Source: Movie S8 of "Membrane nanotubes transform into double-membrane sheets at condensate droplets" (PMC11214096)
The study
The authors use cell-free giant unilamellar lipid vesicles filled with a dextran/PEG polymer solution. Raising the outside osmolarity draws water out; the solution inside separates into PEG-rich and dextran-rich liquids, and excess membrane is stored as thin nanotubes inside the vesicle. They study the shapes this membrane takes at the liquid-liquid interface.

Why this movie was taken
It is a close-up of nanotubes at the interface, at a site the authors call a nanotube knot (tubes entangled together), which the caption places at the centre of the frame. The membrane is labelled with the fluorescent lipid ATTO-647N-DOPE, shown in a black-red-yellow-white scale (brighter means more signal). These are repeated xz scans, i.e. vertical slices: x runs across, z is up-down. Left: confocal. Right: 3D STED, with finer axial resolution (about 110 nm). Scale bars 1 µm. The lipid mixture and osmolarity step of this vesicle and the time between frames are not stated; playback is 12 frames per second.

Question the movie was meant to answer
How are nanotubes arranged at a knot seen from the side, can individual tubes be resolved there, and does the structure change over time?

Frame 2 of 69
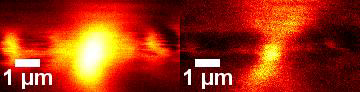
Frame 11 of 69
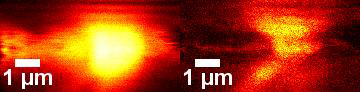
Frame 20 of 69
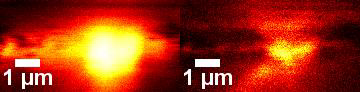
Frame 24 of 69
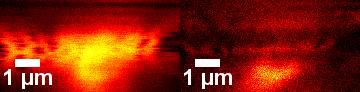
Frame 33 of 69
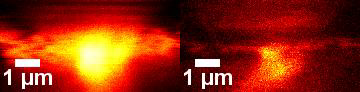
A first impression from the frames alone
The knot returns to a few recognisable cross-sections instead of taking ever-new shapes. Frames show a two-lobed or heart-shaped core with a short arm rising on one side in frames 18-20. It is lost by frame 24, then a very similar heart or wedge reappears in frames 35-39 and 43. Likewise the compact core with a tilted hourglass of glow in frames 2-10 returns in frames 47-51. A loose tangle of fluctuating tubes should lose its shape with time. Inference: the knot may have a lasting internal architecture (a twisted bundle, fixed crossings, or a small bud with tubes attached) that translates and turns almost as a rigid body while the tubes around it stay fluid. This goes beyond saying that the knot survives, because it suggests the knot remembers its arrangement.

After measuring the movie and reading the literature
A membrane-tube knot retraces its side views once
In one movie of one tangle of membrane tubes, the side view passes through a series of shapes and then once back through them in reverse, as a single lasting tangle drifting through the imaging plane would do, although blur could hide changes inside it.

What cannot be tested comes first. Motion across the slice was not recorded, the time between scans is unknown, and only one side-view movie exists. The count is one knot and one out-and-back excursion.

The first reader saw the knot return to earlier shapes, and the pixels agree. After registration, all three forms tested come back: compact at 0.95, broad at 0.94, heart at 0.96, against 0.65-0.85 between different forms. Neighbouring scans match at 0.965, so revisits are about as alike as the next scan, though some single pairs are ordinary for this movie. The match holds in the core rows alone. Frames are not repeated: they differ, and the left flank is unrelated between matched groups, while the right flank partly recurs.

The shapes return in reverse order (Spearman -0.91). One lasting object sliding through the plane and back would give this. That cause is inferred. 'A few recognisable shapes' is better read as positions along one path than as preferred states, and after frame 54 the knot does not return.

The hourglass should not be read as anatomy. It lies about 1 µm above and below the interface, and Fig. 2E shows ghost bands around a thin sheet imaged the same way. Against this, calculated lobes are much weaker than those seen, and a fitted static object was not clearly better with drift (0.85) than without (0.81).

Does the knot remember its arrangement? I ran the finder's own refutation test. With the two fitted optical responses, a different random object reproduced all three views in 3 of 105 pairs. With stronger blur, 35 of 40 passed, although no blurred object gave three distinct views as the movie does. A 10% stretch is invisible. So a lasting overall shape is supported; fixed internal crossings and turning are not shown. In Movies S5 and S6, cores stay similar across 60 frames while the arms match less well.

The source already says knots behave as one integrated structure and that the S8 focus fluctuates because the structures move. Fig. 5 shows knots only from above, and Fig. 4 has no knot test. What is left as new is one measured reversed sequence and a caution about the glow. Repeated 3D stacks of one knot, with a bead imaged at the same depth, would settle the rest.

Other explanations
Probabilities overlap where stated.
1) Rigid knot that also TURNS, as the first reader proposed: 20%, overlaps with the best explanation. For: S6 bar angle SD about 21 degrees, but noisy. Against: translation alone gives a mirrored order; one slice cannot separate them.
2) Fluid tangle that revisits similar outlines, or whose tubes exchange inside a stable outline: 15%. For: one excursion; 10% stretch invisible; blurred model leaves 26 of 50 objects at >=0.96 after 0.2 µm scatter. Against: with unblurred responses 0.1 µm scatter lowers the median to 0.89-0.90; three forms return in reversed order.
3) Optics alone, any compact bright object giving these outlines: 15% for the core, about 65% for most of the glow. For: Fig. 2E ghosts; blurred null 35 of 40. Against: core rows separate the forms; confocal shows a second right-hand mass in f11-21 and f34-44.
4) Repeated or spliced frames: excluded. Scaling or saturation: not the cause in STED, confocal is compressed.
5) Tubes really standing up and hanging down from the interface: about 10%; lobe strength beyond the model leaves room for it.

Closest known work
Nearest: PMC11214096, the source, opened by passages and figures: same conclusion that knots last and move as one unit. Left as new: only the measured, single, reversed return of side views in S8 and the caution that the glow is probably optical. PMC6465328 (opened by passages): tubes form a thin crowded layer at the same interface; no knots in passages found. PMC5017529 (opened by passages): coma shifts the 3D STED zero laterally, oppositely to 2D, from tilted coverslips or decentred lenses; optics only. PMC5962904 (opened by passages): aberrations distort and shift STED foci; optics only. Searches returned no other report of nanotube knots in vesicles; the search covers titles and abstracts only.

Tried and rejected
Ideal blob and bar simulation: hourglass right in kind, too weak. One static flat object fitted with many aberrated responses (1,496 fits): best 0.85, aberration-free up to 0.77, lobe-free 0.49 (low by construction), no y motion 0.81; does not prove y drift. Lobe-core co-movement: positions 0.83-0.85, steps 0.16-0.23; undecided. Random-object null, the finder's own refutation test: first run crashed after one response with 2 of 25 passing, rerun 0 of 40, 1 of 40, and 35 of 40 with extra blur; depends on unknown blur. Core angle in S5/S6: too noisy, some locks off the core.

